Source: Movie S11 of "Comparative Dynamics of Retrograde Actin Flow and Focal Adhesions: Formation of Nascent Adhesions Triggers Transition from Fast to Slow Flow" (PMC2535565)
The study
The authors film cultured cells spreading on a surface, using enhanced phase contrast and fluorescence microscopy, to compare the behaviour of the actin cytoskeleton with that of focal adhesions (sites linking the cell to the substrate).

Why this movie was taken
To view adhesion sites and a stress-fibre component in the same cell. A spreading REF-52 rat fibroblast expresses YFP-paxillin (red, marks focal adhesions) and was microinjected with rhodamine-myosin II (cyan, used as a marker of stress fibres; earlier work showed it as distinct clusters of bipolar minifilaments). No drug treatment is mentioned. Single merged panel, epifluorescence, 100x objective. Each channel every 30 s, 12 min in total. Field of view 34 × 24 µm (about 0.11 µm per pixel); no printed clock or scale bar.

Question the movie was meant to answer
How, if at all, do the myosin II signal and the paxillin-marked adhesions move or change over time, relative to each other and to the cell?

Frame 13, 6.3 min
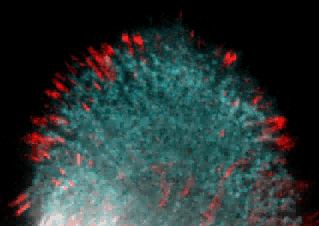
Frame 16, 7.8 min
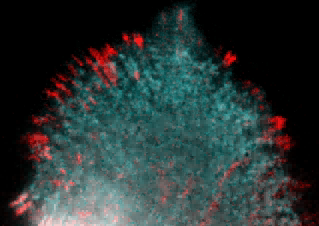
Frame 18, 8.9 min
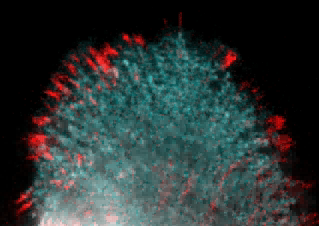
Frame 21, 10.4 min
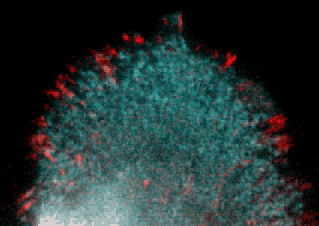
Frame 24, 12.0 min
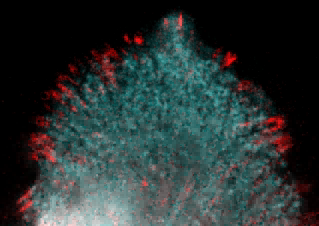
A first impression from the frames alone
Paxillin streaks left by one protrusion persist through collapse and bound the later protrusions at the same site. Seen: at 5.7 min the protrusion narrows to a point, and a paxillin streak then sits at that location (6.3-6.8 min) beyond the main cytoplasm. It stays at essentially the same place to 12.0 min. The edge re-extends over it by 7.8 min, collapses at 8.9 min leaving both streaks outside, and returns at 9.4 min. At 10.4 min the thin sheet lies between the two streaks, one side pinned along the longer one. Established: adhesions can stabilise protrusions, and retraction fibres can hold adhesive remnants. Inference: the streaks may act as a spatial memory that sets where and how widely the edge re-extends. The background mentions no such reuse.

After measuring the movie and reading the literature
New adhesions outlast repeated edge retractions
In one spreading fibroblast two small new adhesions stay put while the thin edge around them fades and returns, much as the paper's phase-contrast movies show elsewhere; whether the adhesions decide where the edge regrows is untested.

What cannot be decided comes first. To show that the streaks set where the edge regrows one must ablate them and mark the membrane; neither is possible from this file. The one test I could run, advance before and after the streak with the streak masked, is undecided.

The movie shows one cell, one site and 23 independent frames. The longer paxillin streak is undetected in frames 9-12, appears at frame 13 where the protrusion had its apex one frame earlier, and is detected in 12 of 12 frames to 24 at x=180 within 0.3 px. It lengthens inward and brightens, like a maturing adhesion. Drift is at most 0.5 px. Around it the myosin signal falls to near zero at frames 14 and 18 and returns.

Three parts of the description do not hold. The shorter streak first appears at frame 15 and settles from 17, so the 5.7 min protrusion did not leave it. The sheet's right side stops at the long streak in only 1 of 8 later frames measured. And the streaks are not shown to lie outside the cell: cyan is myosin II and black is clipped, and other adhesions extend as far beyond the same mask. They may sit in a filopodium, on a fibre, or under a sheet too dim to see.

Phase contrast shows the likely event. In S7 one new adhesion keeps its tip while the edge withdraws to near it and regrows twice. In S6 the sheet collapses to a pointed outline around one of two new adhesions, then returns. That is 2 of 5 movies opened; S8 and S9 gave no clear case, and S6 comes from the S5 cell. The Fig. 2C legend describes withdrawal and regrowth, and Fig. 5 draws recovery above a new adhesion. A later REF52 study with a membrane dye saw the edge cycle near persisting filopodial adhesions.

Evidence on the memory idea is mixed. For it, advance near the streaks rises from about 2.7 to 4.1-4.5 px per frame, and the masked apex moves from mostly x 185-194 to 169-185. Against it, p is 0.26-0.33, advance elsewhere rises too, the apex had reached x=180 before the streak, and this sector was already very mobile. A third adhesion at x=192 is lost there. My first statement that advance did not rise was wrong and is withdrawn.

I conclude, by inference, that this is the known adhesion-protrusion cycle. Only a causal bias of location would be new, and it remains unproven.

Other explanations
A. Streaks cause re-extension at their site (spatial memory), about 7%. For: with streak columns masked, advance near them rises from 2.7-2.8 to 4.1-4.5 px/frame, and edge SD from 6.1-6.3 to 6.6-7.9; the masked apex lies mostly at x 185-194 in frames 3-12 but 169-185 in frames 15-24 at thresholds 8 and 15. Against: permutation p=0.26-0.33; advance away from streaks rises too, 2.1-2.7 to 2.7-3.7; large rises also occur at x~217-234; the unmasked apex was already at x~180 at frame 12, before the streak; the masked apex is biased toward the mask borders (175, 185).
B. Persistent protrusive hot spot that makes both adhesions and regrowths, about 60% as the cause of location. For: radial edge SD at x~178 was the highest of the 27 sampled directions before the streak (9.8 px). Against: it was then mainly centred near x=191, and it does not by itself explain the shift.
C. Streaks in a filopodium or retraction fibre outside the lamella, about 40% as geometry. For: narrow, straight, dark flanks. Against: no membrane or actin channel.
D. Thin sheet never left, about 50% as geometry. For: myosin is not a membrane marker and black is clipped. Against: not visible.
E. Codec, drift or stuck pixels, about 3%. Against: onset at frame 13, changing length, fixed field.
F. Focus change, about 5%. Against: change is local.
B-D are not mutually exclusive with the best explanation.

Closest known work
Nearest, opened: PMC2535565, the source. Same line and marker; new adhesion, withdrawal, regrowth (Fig. 2C). Differs: other field, phase contrast, no memory claim.
Nearest outside, opened in part: PMC4167701 (Hu et al. 2014). REF52, beta3-integrin-EGFP and DiI membrane stain. Filopodia shaft adhesions persist and elongate while the edge overruns them and cycles nearby (protrusion 38+/-30 s, retraction 28+/-21 s); cycle patterns stayed similar at several positions near adhesions on glass (18 adhesions, 6 cells), while adhesions locally restored cycling on soft gels (19 adhesions, 3 cells). Differs: integrin marker; regrowth probability at adhesions not measured in the parts I read.
Left as new: only an unproven causal bias of regrowth location. PMC6345628, PMC3817791, PMC8942371 and PMC2684528 were seen in search results only, not opened.

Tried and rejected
My first draft said edge advance does not rise after the streak (4.4 versus 4.6 px/frame, one direction, streak not masked). Masked column tests show a rise, so that statement is withdrawn; the rise is not significant. Streak as artefact: rejected. Streaks as lateral bounds: rejected for most frames. Cyan as membrane position: rejected. Automatic edge reading in S7 was polluted by ruffles, so the edge was read from kymograph and frames. Literature searches found no direct test of the claim. S8 checked again frame by frame: no clear case.

